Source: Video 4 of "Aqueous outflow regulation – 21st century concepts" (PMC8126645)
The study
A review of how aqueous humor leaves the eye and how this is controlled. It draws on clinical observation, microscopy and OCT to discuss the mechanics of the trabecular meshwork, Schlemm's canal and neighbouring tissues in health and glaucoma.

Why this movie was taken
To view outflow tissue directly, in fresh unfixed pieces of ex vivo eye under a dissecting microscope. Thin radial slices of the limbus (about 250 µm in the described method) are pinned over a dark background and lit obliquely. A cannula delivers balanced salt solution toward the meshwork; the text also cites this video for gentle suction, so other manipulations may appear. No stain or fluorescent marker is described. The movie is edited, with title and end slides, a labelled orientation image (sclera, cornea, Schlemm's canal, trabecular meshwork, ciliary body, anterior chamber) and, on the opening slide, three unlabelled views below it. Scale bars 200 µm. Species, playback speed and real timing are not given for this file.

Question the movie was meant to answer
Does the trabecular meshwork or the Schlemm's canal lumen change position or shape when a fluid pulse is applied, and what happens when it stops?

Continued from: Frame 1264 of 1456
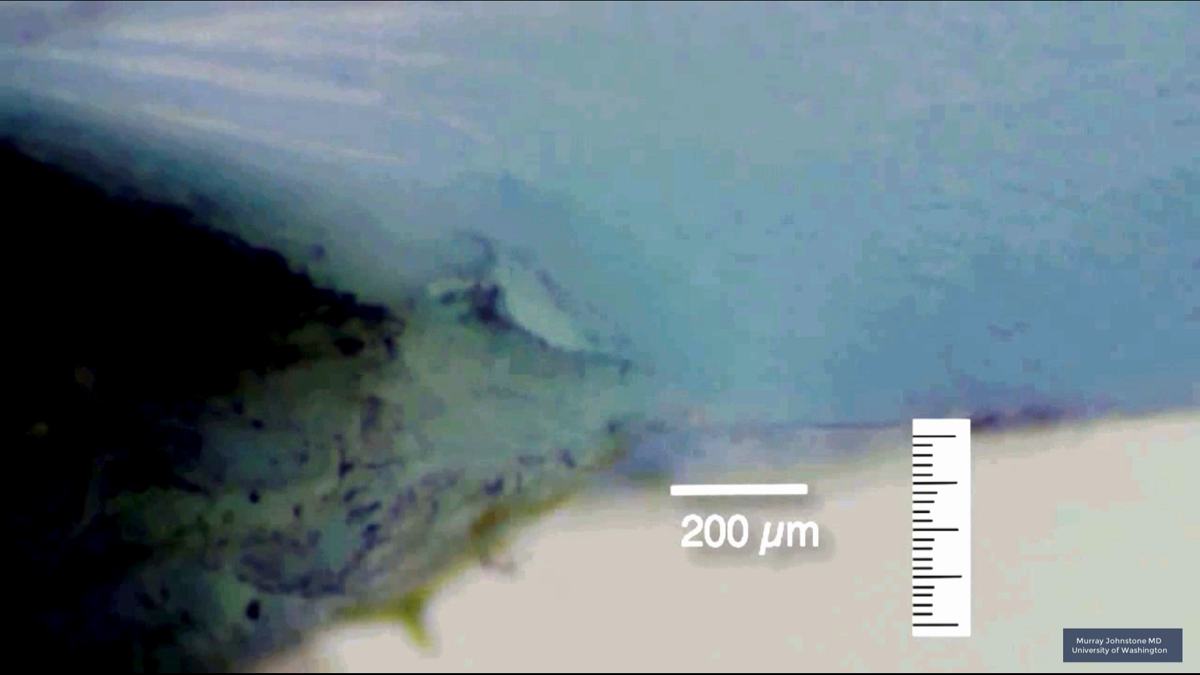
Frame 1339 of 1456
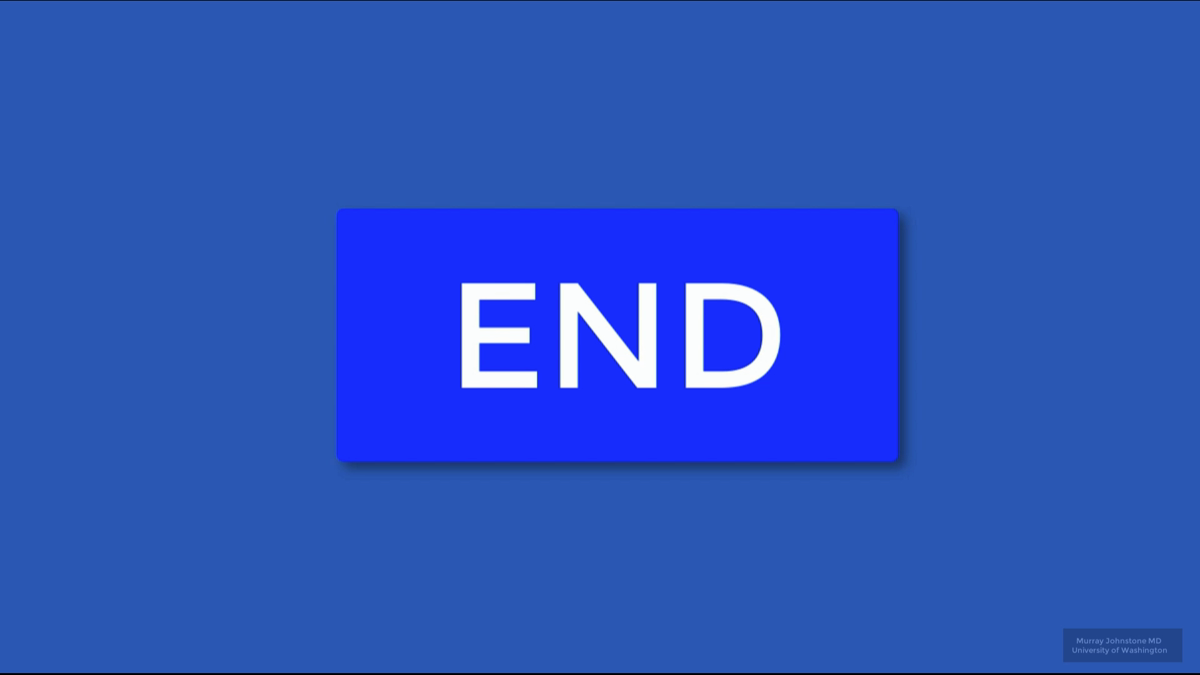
The trabecular meshwork completes one last outward displacement, then Schlemm's canal is open again before the end slide. The inner wall approaches the nearly fixed corneoscleral wall through frame 1301, when the lumen is below about 20 µm, leaves only a thin slit by frame 1306 to 1314, and is widely separated again by frame 1327. The dark tissue at the ciliary end lies against the outer wall at the slit stage and is parted from it by a pale gap once the canal is open.

The meshwork deforms unevenly. As the canal closes, a dark spot toward the ciliary side moves outward by about 20 µm and then falls partly back, while the brown chamber-side rim nearer the cornea moves about 40 µm toward the chamber; both return on reopening. Fluid probably spreads these layers, although slice tilting remains possible.

A pale object in the chamber near closure, again gone on reopening, fits a cannula delivering the load. Together, the views show a mobile inner wall and a meshwork that yields under load. The reopening is one step back to the same open picture, so recoil, its speed and its repeatability remain unproven.

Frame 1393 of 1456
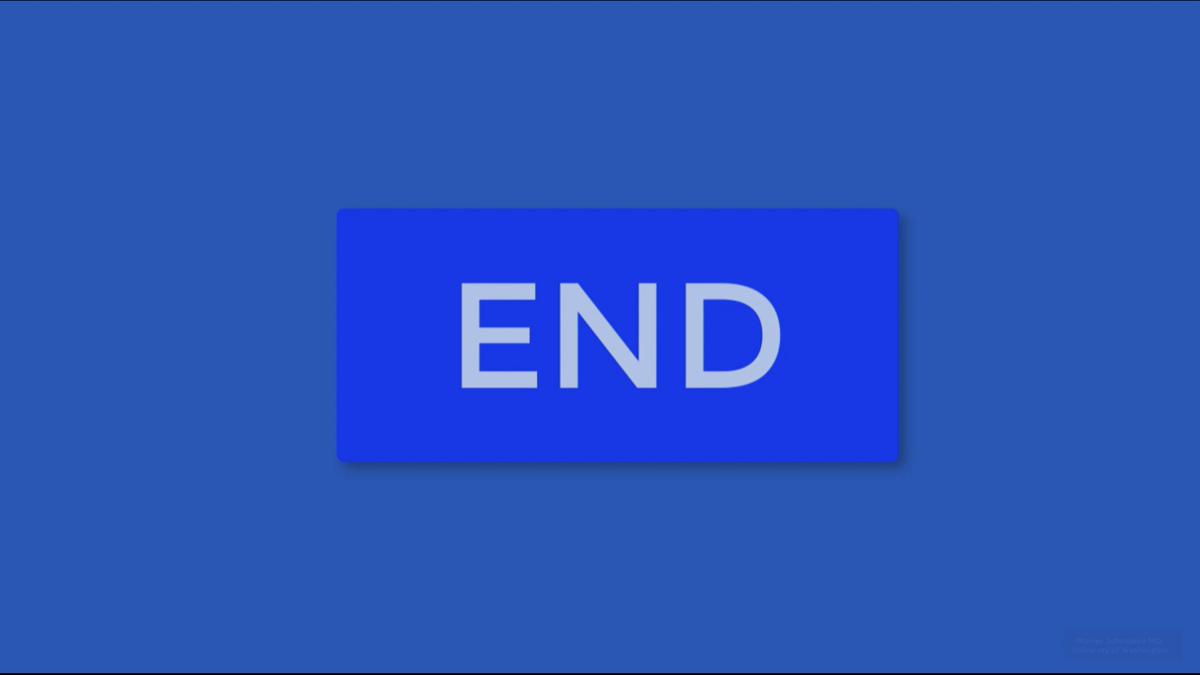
The trabecular meshwork and Schlemm's canal are no longer in view; only the fading end slide is shown, so this interval adds nothing about how the tissue behaves. The canal was last seen wide open, with its inner wall away from the corneoscleral wall, but that was the same picture that began each closure. Whether the beams fully recover their unloaded shape, as a purely elastic meshwork would, or creep back slowly, as a viscoelastic one would, is therefore left open.

The movie's question is answered in part: the inner wall moves far enough to nearly close the lumen, and an open state is also seen. What happens when a pulse stops is not recorded, because every slit is followed at once by a return to the first picture. Johnstone's group states that the meshwork recoils to its baseline shape after the pulse wave (PMC10607137), which is plausible here but not shown by these frames.

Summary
The trabecular meshwork is a compliant wall between the anterior chamber and Schlemm's canal. In life, aqueous filters through its beams and the canal's inner-wall endothelium before draining to the veins. In this excised slice, with no circulation, the movement is probably passive mechanics. The movie shows one closure as six positions, each held about 20 frames and replayed: the canal starts about 65 to 70 µm wide at mid-canal, and the inner wall moves outward in five steps (roughly 57, 48, 35, then below 20 µm) to a thin slit, against a corneoscleral wall that shifts no more than about 15 µm. The slit is reached by frames 85, 205, 325, 445, 550, 670 and 790, and in the enlarged view by 946, 1066, 1186 and 1306. Each time the canal is open again in one step (frames 103, 223, 343, 463, 568, 688, 808, 967, 1087, 1207, 1327), in the same picture that began the closure. The one short cycle (463 to 568) comes from a shortened first hold. The cycles are therefore not independent pulses, and opening and closing speeds cannot be compared. The inner wall moves least at its corneal end, like a sheet anchored there, while chamber-side tissue of the cut face moves the opposite way.

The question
The movie answers partly. It clearly shows that the meshwork changes position and the canal lumen changes shape: the lumen goes from about 65 to 70 µm to a slit (frames 982 to 1066) because the inner wall moves while the outer wall stays nearly still. The title attributes this to a fluid pulse, and a pale, blunt object, probably the cannula, is present on the chamber side in the last three positions (frames 1042, 1063, 1073), but flow and pressure are not shown. What happens when the pulse stops is not recorded: the open canal after each slit is the clip returning to its first picture. Recoil is reported by the same group, with distension and recoil taking about 250 ms (PMC10607137), and is plausible here, but this file does not show it, its speed or its repeatability.

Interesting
1. Darkly pigmented tissue projects from the inner wall near the ciliary end. A pale gap of roughly 15 µm separates it from the outer wall when the canal is widest (frame 982), a faint link appears at frame 1024, and it overlaps the outer wall from frame 1042. It could be a pigmented projection, or one of the cylindrical connections known to link the inner wall to flaps and septa on the outer wall (PMC9289287). Confidence is high that it moves with the inner wall, low that it is a tether. Serial-section electron microscopy, or cutting it and repeating the pulse, would test this.

2. The inner wall goes outward by about 60 to 70 µm while brown chamber-side tissue goes about 50 µm toward the chamber, so the cut face widens during closure (frames 982 to 1084). Fluid may spread the beams, so the meshwork may not behave as one sheet. Confidence is high in the opposite movement, low in its cause, because blurred deeper tissue recedes and slice tilting could mimic it. Volumetric OCT with strain mapping during pressure-controlled perfusion would separate the two.

3. The pale object, very roughly 150 to 200 µm wide, abuts the meshwork near its ciliary side when the canal is shut (frame 1084). Fluid pressure and direct pushing would both displace the inner wall. Confidence is moderate that it is the cannula, low in which action dominates. Unedited high-speed imaging with a pressure record, tracer beads in the stream and a control approach without flow would tell, and would also capture the release.

